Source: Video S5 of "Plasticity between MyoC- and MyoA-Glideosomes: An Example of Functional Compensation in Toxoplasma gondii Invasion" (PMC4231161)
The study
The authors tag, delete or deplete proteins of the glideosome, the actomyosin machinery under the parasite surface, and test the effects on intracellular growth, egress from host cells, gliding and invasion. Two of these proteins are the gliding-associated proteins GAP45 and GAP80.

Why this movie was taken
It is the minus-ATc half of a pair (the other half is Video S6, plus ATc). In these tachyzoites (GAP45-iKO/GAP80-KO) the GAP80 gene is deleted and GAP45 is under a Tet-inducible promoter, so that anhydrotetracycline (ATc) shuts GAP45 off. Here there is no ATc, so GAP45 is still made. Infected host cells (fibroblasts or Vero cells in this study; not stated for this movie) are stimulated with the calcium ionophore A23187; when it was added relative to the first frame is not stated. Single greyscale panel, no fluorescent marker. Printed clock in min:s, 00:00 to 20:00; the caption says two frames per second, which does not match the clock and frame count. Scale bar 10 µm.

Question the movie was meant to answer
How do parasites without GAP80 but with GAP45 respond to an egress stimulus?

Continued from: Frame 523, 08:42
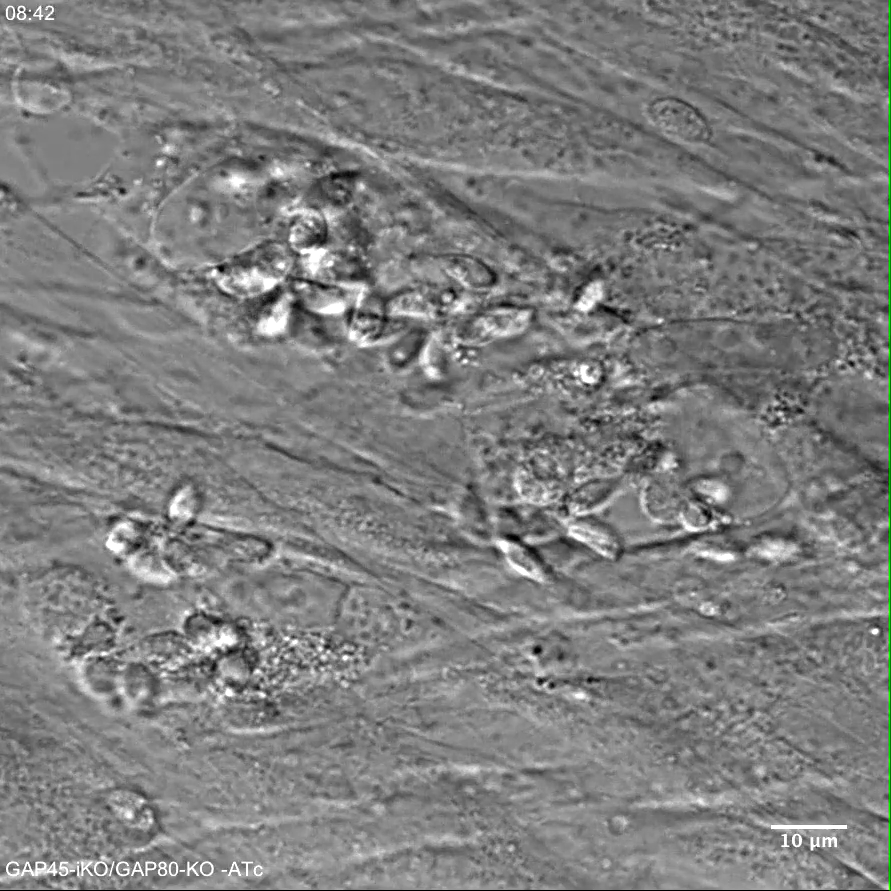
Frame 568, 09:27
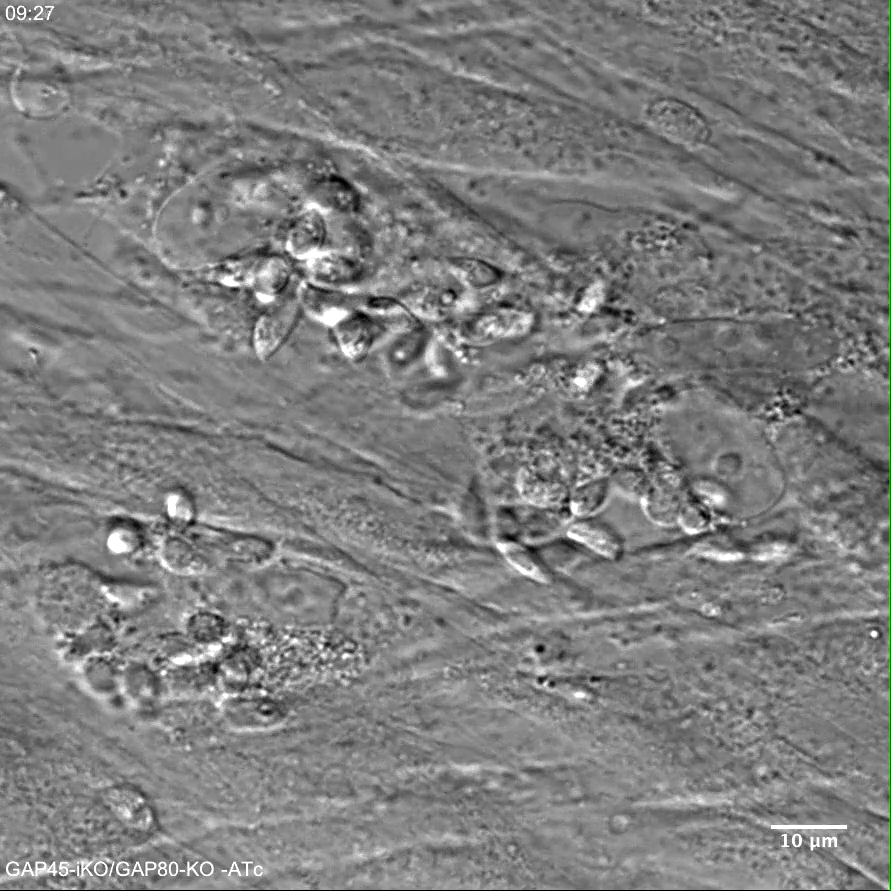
The tachyzoites are still pushing hard against their anchors, and the upper-left rosette now moves in three dimensions. Its lower parasite stretches into a curved crescent by 08:51, folds sideways by 08:57, swings downward at 09:03, looks rounded and nearly end-on at 09:12, then lengthens into a teardrop by 09:27, its inner end barely shifting. This sweep resembles the twirling described in other work, where a tachyzoite spins on its basal end, so GAP45-anchored MyoA may be driving rotation around a basal hold. Its neighbour tips from end-on to elongated around 09:03, then curls along a pale rounded outline, possibly a membrane bleb, which is gone by 09:21.

Above the lower-left vacuole, one parasite separates from the cross at 09:03-09:12 and shifts about 5 µm toward the damaged host cell before stalling there. Some tethers may therefore be giving way. The vacuole below loosens too, with an oval parasite clearer at its lower edge, though focus may contribute. Parasites at the first-opened vacuole mostly stay put.

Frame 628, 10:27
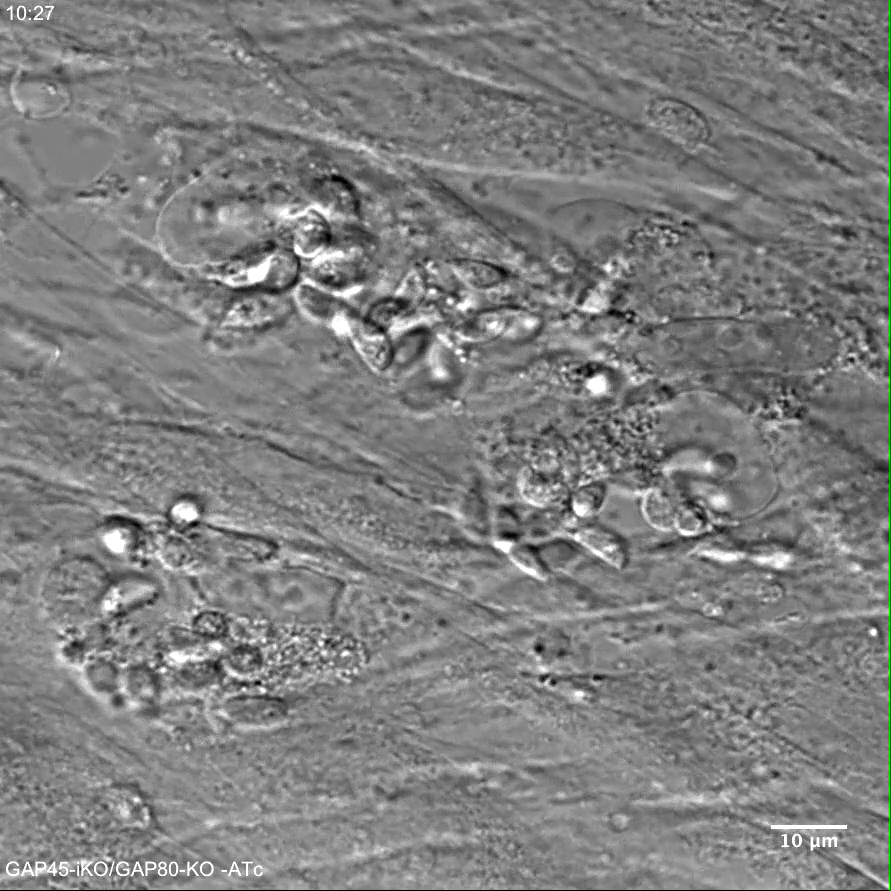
The tachyzoites remain motile but bound to their clusters, and the upper-left rosette's lower parasite is now sweeping through another arc. It folds beneath its neighbour by 09:36, bends into a crescent by 09:57, then lies longer and flatter beside the host nucleus by 10:27. The continued turning fits GAP45-anchored MyoA working against a basal hold, although this last flattening could be partly passive settling.

In the connecting chain, one teardrop lengthens outward by several micrometres, mostly by 09:57, then stalls. Its slender neighbour tips nearly end-on by 09:48-09:57 and lies sideways at 10:06, before overlap hides which cell it becomes.

Beside the first vacuole to burst, a curved profile emerges over the host nucleus from about 09:57, probably a parasite extending from the clump. Above the lower-left vacuole, one cell leans to one side at 09:27, points straight out by about 10:00, leans to the other side by 10:21 and is end-on by 10:27-10:33. Its base stays put and it keeps turning the same way, taking about 80 s for the full turn, which makes twirling likely here too. The cell that shifted away earlier stays nearby, so its loosened tether has not yet led to sustained gliding.

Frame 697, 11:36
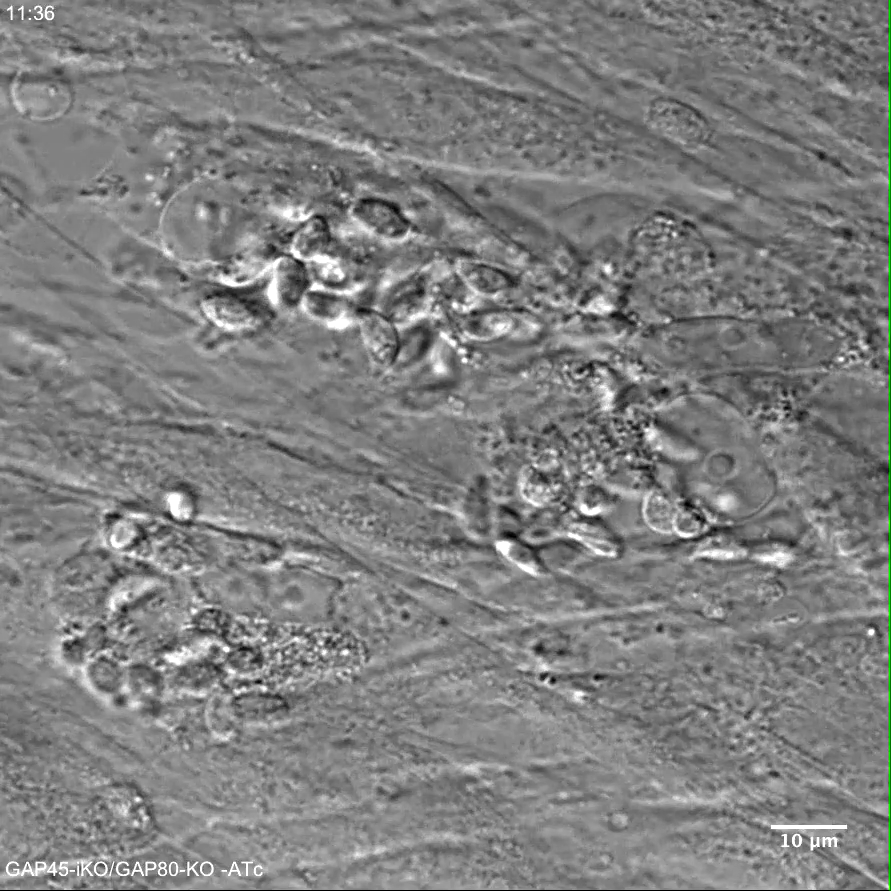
One tachyzoite finally separates from the upper-left rosette while its siblings keep working against their anchors. The parasite at the rosette's upper edge edges outward from about 10:51, its whole oval outline is visible by 11:03, and by 11:36 it lies about 6 µm from where it started with a gap behind it. That is only 0.1-0.2 µm/s, and tilting may add to the apparent travel, so a tether or membrane remnant has probably loosened without true gliding following. Lower in the rosette, another parasite swings downward between 10:51 and 11:24, its inner end staying at the common centre.

Above the lower-left vacuole, one cell sweeps through a full turn: end-on near 10:30, a teardrop leaning to one side at 10:40-10:54, pointing straight out at about 11:06, leaning to the other side by 11:24 and end-on again at 11:30. The turn takes about 60 s, faster than the last, and always runs clockwise in this view. In other work tachyzoites twirl clockwise, upright on their posterior ends (PMC3906025), so this is probably twirling driven by GAP45-anchored MyoA, and is unlike passive settling. The profile over the host nucleus near the first vacuole to burst also changes orientation repeatedly, supporting a parasite sweeping above it, beside a nucleolus that belongs to the host.

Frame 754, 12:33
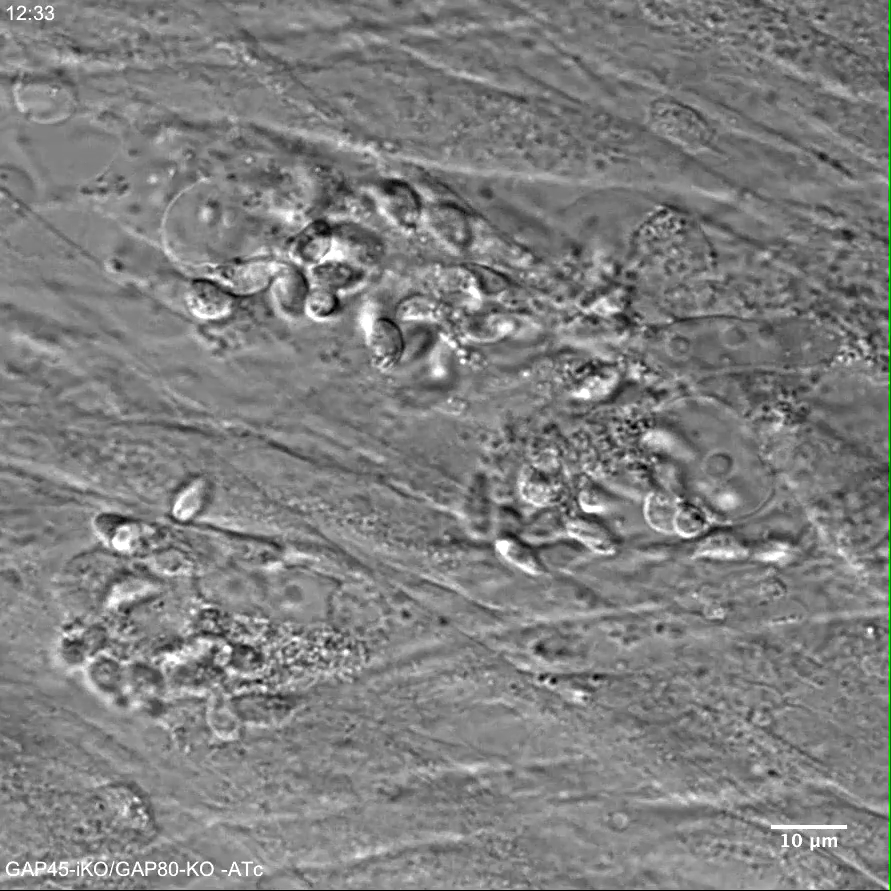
Two tachyzoites have now left their anchors and are travelling, so release from the clusters is continuing slowly. A parasite at the rosette-facing end of the connecting chain pulls away from about 11:45, reaches the cell that had left the upper-left rosette by 11:54, and keeps moving upward behind it while that cell shifts several micrometres along the host cell. By 12:33 both lie clear of the clusters. If I have followed the chain parasite correctly as the pair changes places, it covers roughly 12 µm at about 0.25 µm/s, slow for gliding but more sustained than a pivot. This progress fits GAP45-anchored MyoA pushing once a tether gives way, and qualifies my earlier doubt that travel would follow separation.

The others still turn in place: a lower rosette cell shortens to nearly end-on by 12:24. The cell above the lower-left vacuole is now twirling faster, still clockwise, with turns of about 30 s and then 20 s against the 60 s turn before, so its motor output is rising rather than running down. Parasites beside the first vacuole to burst hardly move.

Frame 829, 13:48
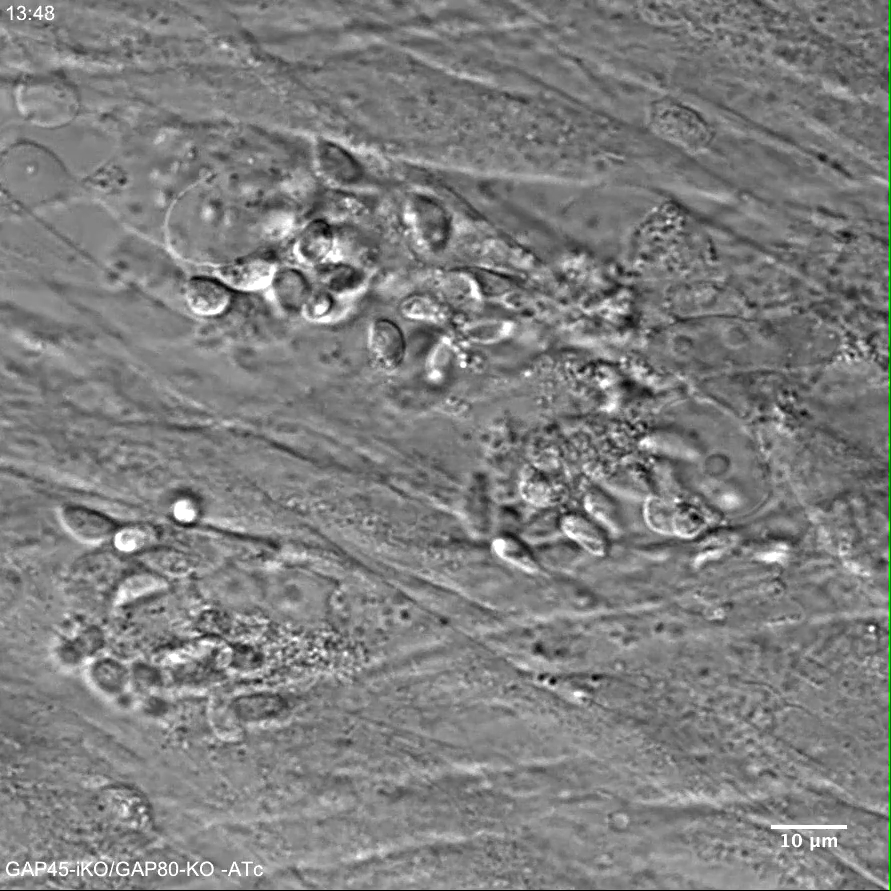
One of the two freed tachyzoites travels on, then stalls, so release brings movement without lasting glides. The leading parasite slides along the upper edge of the damaged host cell, covering roughly 9-10 µm by about 13:24 (about 0.2 µm/s), then stops. Its follower mainly turns upright and shifts about 3 µm. GAP45-anchored MyoA probably drives this slow travel, with traction or host debris perhaps setting the limit.

In the upper-left rosette, a parasite raised out of focus swings toward the chain and back, then lies curled along the rosette's lower edge by 13:48. Above the lower-left vacuole, the twirling cell completes about four turns, each passing through upright, sideways and end-on in roughly 12-20 s and always clockwise. A cell on a fixed base that keeps spinning this fast argues against a general fading of motility or adhesin secretion. Its neighbour stretches several micrometres outward by 13:24, then holds.

A smooth bulge beyond the upper-left host cell also enlarges, probably a membrane bleb, so host damage is continuing.

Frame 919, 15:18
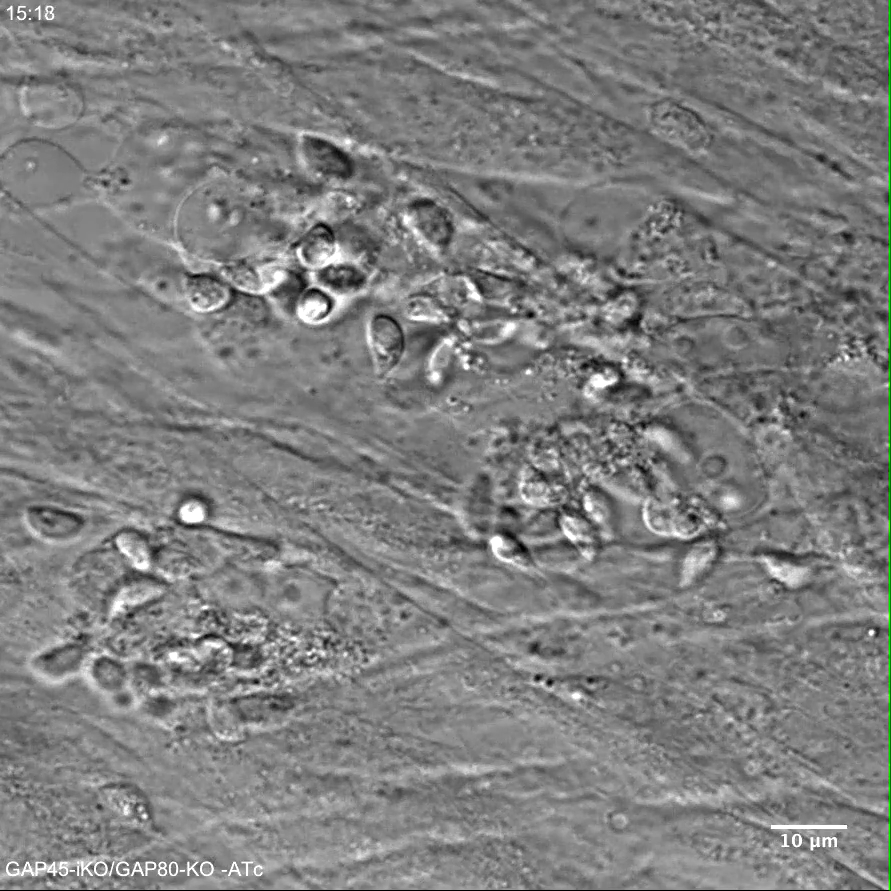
A second group is now loosening: one tachyzoite detaches from the cluster above the lower-left vacuole. It touches its neighbour at 13:48, edges outward with a gap opening by 14:33, and ends about 4 µm away, only about 0.05 µm/s. A weak tether has probably given way, but GAP45-anchored MyoA is gaining little traction. Nearby, the twirling cell keeps a steady clockwise spin of about 15 s per turn on a base that hardly moves, so strong motor output and poor travel exist side by side in one cluster.

The vacuole below is still emptying late in the movie. From about 14:48 a parasite lengthens outward from its far edge, where only dark rounded profiles had been, and by 15:18 it protrudes clearly.

The freed leader on the upper-left host cell advances only about 2 µm, and its follower barely shifts, so their travel has mostly stalled. Elsewhere, reorientation dominates: a chain parasite extends a pointed tip by 14:33, one far-right straggler turns crosswise around the same time, and a lower rosette cell rounds up nearly end-on by 15:18. Motility therefore persists across the clusters, but dispersal remains slow.

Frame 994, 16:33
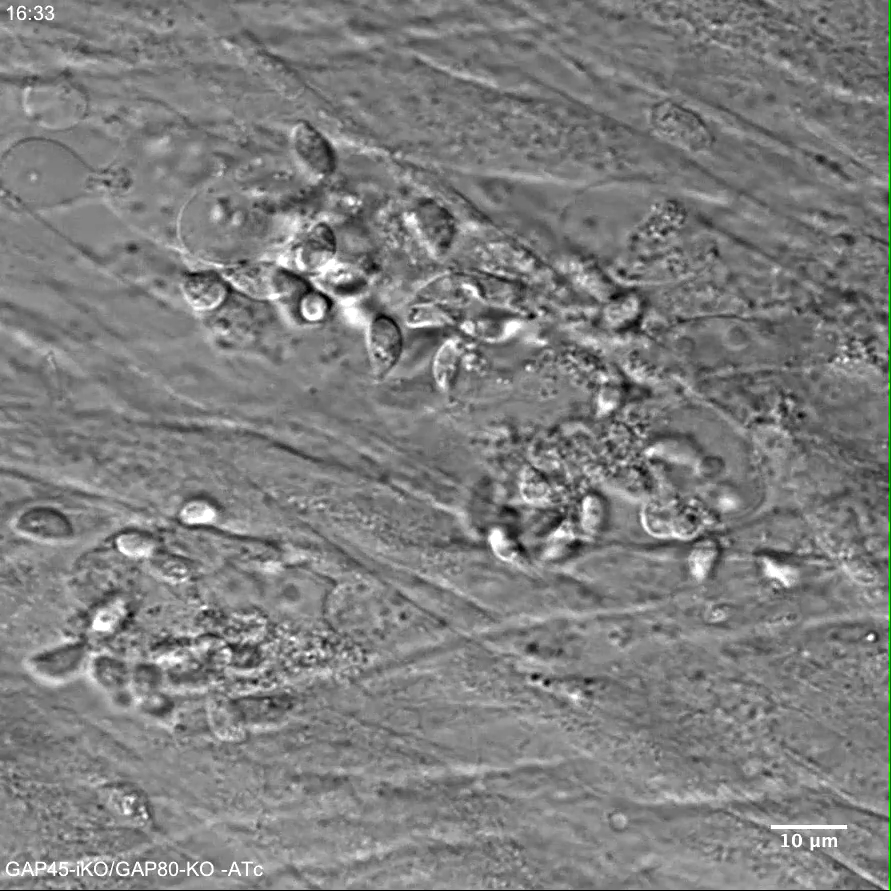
The tachyzoites are still generating force 16 minutes in, but nearly all of it goes into turning on the spot. The cell above the lower-left vacuole twirls at about 12 s per turn, its fastest so far, passing from upright to sideways to end-on several times a minute and always clockwise. Its neighbour cycles more slowly, roughly every 40 s: end-on at 15:36-15:48, lying down by 15:54-16:06, end-on again at 16:12-16:18 and flat by 16:33. This extends probable twirling to a second cell, and the different rates show that each parasite turns under its own power. In the upper-left rosette, the parasite raised out of focus swings toward the chain by 15:30, curls beneath its siblings by 16:21 and swings back by 16:33.

Released cells fare little better: the freed leader rotates between 15:57 and 16:09 and shifts only about 2 µm, while the cell that detached earlier from the lower-left group advances about 1 µm. A tether therefore cannot be the only brake. Motor force, probably from GAP45-anchored MyoA, has not declined in the twirling cell, so poor traction on debris may be what limits travel.

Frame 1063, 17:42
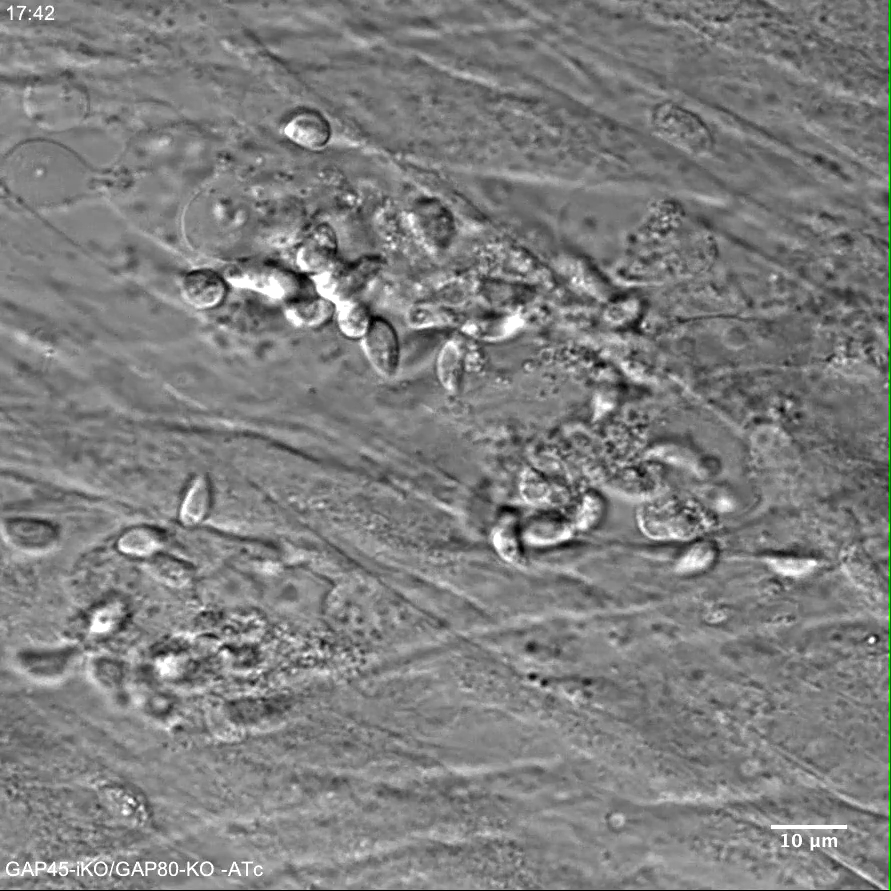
The tachyzoites still have working motors, but travelling cells use them in brief bursts separated by stalls. The freed leader on the upper-left host cell barely moves until 17:30, then by 17:42 turns crosswise and shifts 2-3 µm. This late burst argues against exhausted motility in that cell and fits intermittent traction, probably with GAP45-anchored MyoA pushing.

Above the lower-left vacuole, the twirling cell does not pause: it makes about five clockwise turns, roughly 12-15 s each. Its neighbour stays end-on from about 16:54 to 17:06 and lies sideways by about 17:24, then holds. Their different timing points to independent motility rather than fluid flow or focus drift. The cell that detached earlier creeps about 2-3 µm outward.

In the upper-left rosette, a blurred, raised parasite swings over its siblings; one then stretches toward the chain by 17:18-17:30, but is rounded between both groups at 17:42, still held. Beside the first vacuole to burst, one parasite tips onto its side, and the far-right straggler flattens without leaving.

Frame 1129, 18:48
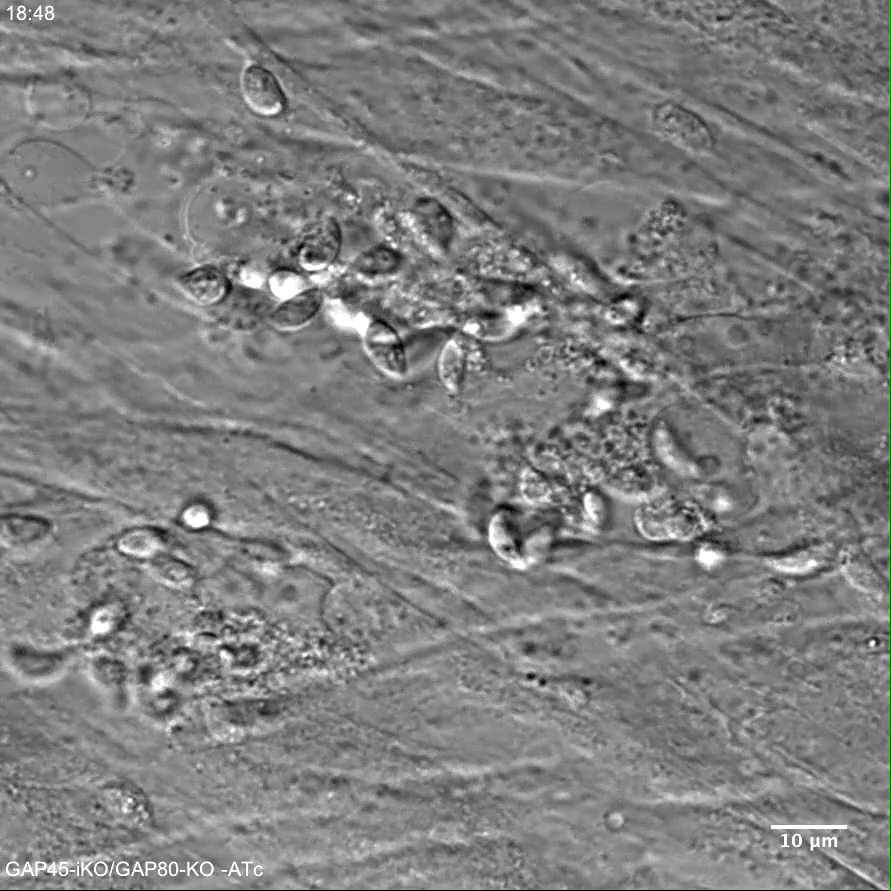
One freed tachyzoite is gliding again, so calcium-triggered motility has not run out even in a cell that had stalled for minutes. The leader on the upper-left host cell stays put until about 17:54, then slides steadily outward, covering 7-8 µm by 18:48. At roughly 0.15 µm/s this remains slow, and it favours regained traction over renewed motor power, with GAP45-anchored MyoA probably pushing.

Tethered cells keep sweeping. The rounded parasite between the upper-left rosette and the chain stretches alongside the chain cell by 18:15, rounds up, points away from the rosette at 18:36, then folds back by 18:48. Above the lower-left vacuole, the twirling cell keeps turning clockwise, about 12-15 s per turn, while its neighbour now lies flat and still. Beside the first vacuole to burst, one parasite tips end-on by 18:27.

The large bulge beyond the upper-left host cell keeps its outline, so this probable bleb has swollen without bursting.

